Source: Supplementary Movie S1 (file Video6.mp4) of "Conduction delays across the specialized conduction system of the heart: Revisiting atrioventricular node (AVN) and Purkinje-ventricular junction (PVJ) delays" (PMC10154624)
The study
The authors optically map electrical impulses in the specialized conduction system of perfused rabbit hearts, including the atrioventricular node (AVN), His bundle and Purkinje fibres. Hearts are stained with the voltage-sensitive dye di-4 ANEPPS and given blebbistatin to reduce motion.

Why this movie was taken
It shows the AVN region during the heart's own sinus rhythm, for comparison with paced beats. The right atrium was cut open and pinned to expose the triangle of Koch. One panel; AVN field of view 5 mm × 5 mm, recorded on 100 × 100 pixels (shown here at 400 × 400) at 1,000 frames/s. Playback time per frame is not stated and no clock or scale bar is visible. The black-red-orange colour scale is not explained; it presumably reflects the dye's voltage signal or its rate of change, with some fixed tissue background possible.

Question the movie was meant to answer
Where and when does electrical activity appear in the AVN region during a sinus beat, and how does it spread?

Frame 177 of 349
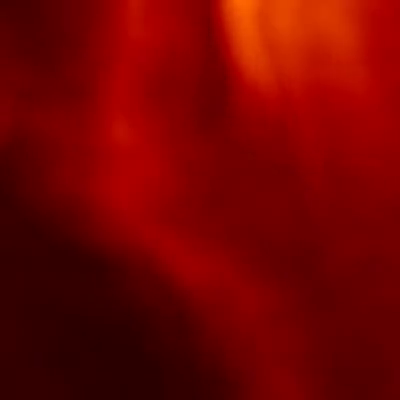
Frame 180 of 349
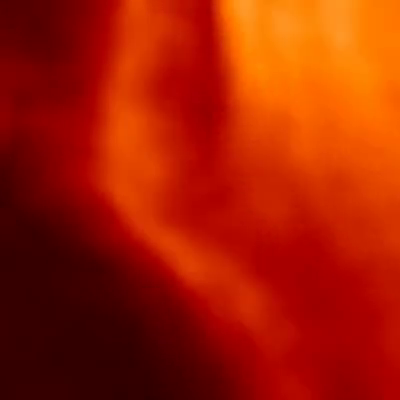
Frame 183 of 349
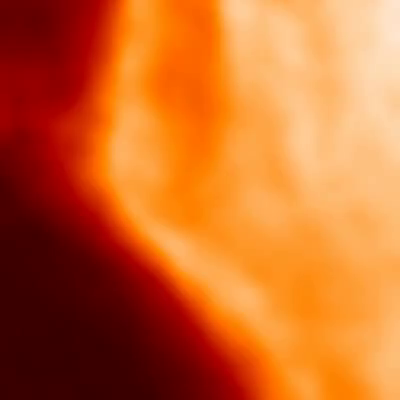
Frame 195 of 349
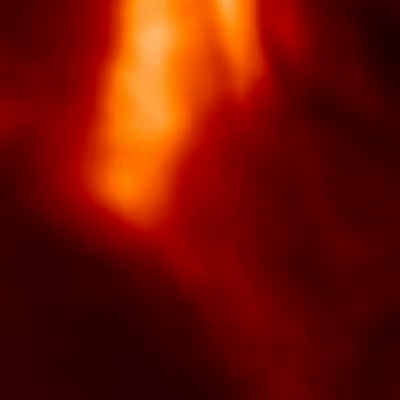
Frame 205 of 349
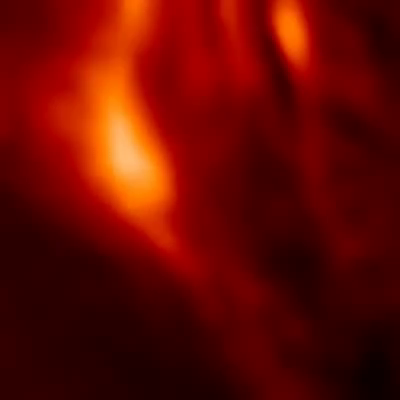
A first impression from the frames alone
The atrial wave meets a sharp timing step along the strand, suggesting a line of block that it goes around. Frames: at 179-183 the signal changes abruptly across the strand's band-facing edge, with advanced muscle on one side and lagging tissue on the other; the step is clearest alongside the strand and softens beyond its lower end. By 189 the relation reverses across nearly the same line. The late zone lags most at the level where the wave first entered and fills from below and from the band side. Inference: this fits a thin insulating or poorly coupled line, with the late zone reached around its end, better than the uniform slow transitional conduction of about 0.35 m/s estimated in the notes. Per-site scaling at an anatomical edge could exaggerate the step.

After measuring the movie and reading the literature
Atrial wave slows beside the AV node
In all 18 atrial beats measured from two views of rabbit hearts, the wave reaches tissue near the AV node 1 to 5 milliseconds late over a short ramp, which the paper's own maps already draw and which does not show a line of block.

What cannot be settled comes first. No tissue section, no pacing from the other side and no unfiltered trace is available, so cause and direction dependence are untested. The one test that could tell a ramp from a blurred step gave a mixed answer.

The delay itself is real. After inverting the colours and giving each pixel its own baseline, tissue left of the bright strand rises 4-5 ms after atrial muscle at the top of the sinus field, 2 ms at row 40 and almost nothing at row 59. A delay of more than 1 ms appears in 18 of 18 atrial beats: one sinus, two paced in the same view, fifteen in a second view.

The sharp step is not there. The largest changes are about 0.8 ms per 0.1 mm and 1.5 ms per 0.2 mm, within a ramp 0.5-0.65 mm wide. Nearly half of the grey jump at frame 179 is a resting offset, and the reversal at 189 is what two similar pulses a few milliseconds apart must do.

Optical blur of 0.2 mm could turn a true step into the same ramp. A blurred step should make boundary traces the sum of both sides. At sinus rows 16-24 a single delayed pulse fits better (0.0063 against 0.0221). But this holds in only 10 of 15 row-bands over three beats, clearly in 4; at the top sinus rows the sum is slightly better, and the second view is undecided. A narrow poorly coupled line therefore stays possible.

The detour is not supported. Half-rise in the late zone is nearly simultaneous, 0.8 ms in 2.7 mm, and a detour at atrial speed would need about 8 ms (calculated). Peak time does climb upward, but the nodal upstroke contaminates it.

The likeliest reading, about 55%, is ordinary: local slowing to an apparent 0.13-0.16 m/s where atrial muscle meets less coupled transitional tissue (quoted 0.35 +/- 0.17 m/s; reduced Cx43). The steepest line follows the strand closely in the second view, but on its atrial side; in the sinus movie it lies on the band side and continues below where the strand ends. So the strand may be a neighbour, not the cause.

The paper does not discuss this delay, but Figure 1C draws the bunched isochrones and Figure 3B the late pocket. Clinical maps already propose a pivot and block near the tendon of Todaro. Little is left as new.

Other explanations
R1. A narrow line of poor coupling (ridge, tendon of Todaro?) blurred by optics; about 32%. For: a true 4.2 ms step blurred by about 0.2 mm gives the same slope (1.74 ms/0.2 mm); the sum model fits the top sinus rows at least as well; in Video8 the steepest line runs 1-4 px from the strand at rows 4-54. Against: sinus rows 16-24 and S2 rows 3-24 favour a shifted pulse; the steepest line lies on the band side of the strand in Video6 but the atrial side in Video8, and in Video6 outlasts the strand below. The filter used by the authors could distort either test. 
R2. Wave blocked and going round the end; about 7%. Against: almost no bottom-to-top order by t50 (0.8 ms in 2.7 mm), and a detour would need about 8 ms at the atrial speed of about 0.7 m/s against 4-5 ms seen (calculated). For: peak time does rise upward (1.8 ms), the left band is 1-2 ms earlier than the late zone, and the late zone is a closed pocket. 
R3. Display, motion or a surface fold hiding path length; about 6%. For: rest offset and the bright/dark, motion-like pair at the strand, frames 205-231. Against: survives baseline correction and precedes that motion. The fold is untested.

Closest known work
Nearest: PMC10154624 (source, opened). Fig 1C and 3B plot the bunched isochrones and late pocket. Left as new: only the numbers and the partial match of the steepest line to a strand. It also quotes Hoffman's 0.25 mm delay zone (0.02-0.05 m/s) at the atrium-node junction, which is slower and nodal. PMC10994155 (passages opened): children in sinus rhythm; wave faster on the atrial side of the tendon of Todaro, a pivot, and unidirectional block stated for the upper triangle near the tendon; same idea as the reader's, coarser, human AVNRT. PMC13116789 (passages opened): wave collision and pivot points in Koch's triangle. PMC4224508 (passages opened): rabbit model, transitional-zone velocity 0.35 +/- 0.17 m/s measured, 0.154 m/s simulated; no strand. PMC3572393 (passages opened): reduced Cx43 in transitional tissue. PMC6798176 (passages opened): optical upstroke shape depends on conduction. Seen in search only: PMC10036810, PMC11009421.

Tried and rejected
First colour inversion gave a false kink at frame 179; its results were replaced by checks on. Slope alone as a test of a step: a blurred step gives the same slope. Peak time in the late zone: pulled late by the nodal shoulder. Uniform conduction at 0.35 m/s: slope at the strand is 2-3 times steeper. My first statement that boundary traces are not two-component at rows 16-44 was too strong: at rows 38-44 one test gave equal fits (0.0136 vs 0.0138 at col 58) and S2 favoured the sum over the plain shift (0.0067 vs 0.0100). Single Video8 beats reach 2.7 ms/0.2 mm, but at 4 ms sampling; the 15-beat median is 1.5 at most. S1 has a smaller delay (1.2-3.3 ms) and a less regular steepest line (cols 40-59). The left band as the source of filling: cannot tell, mixed signals.

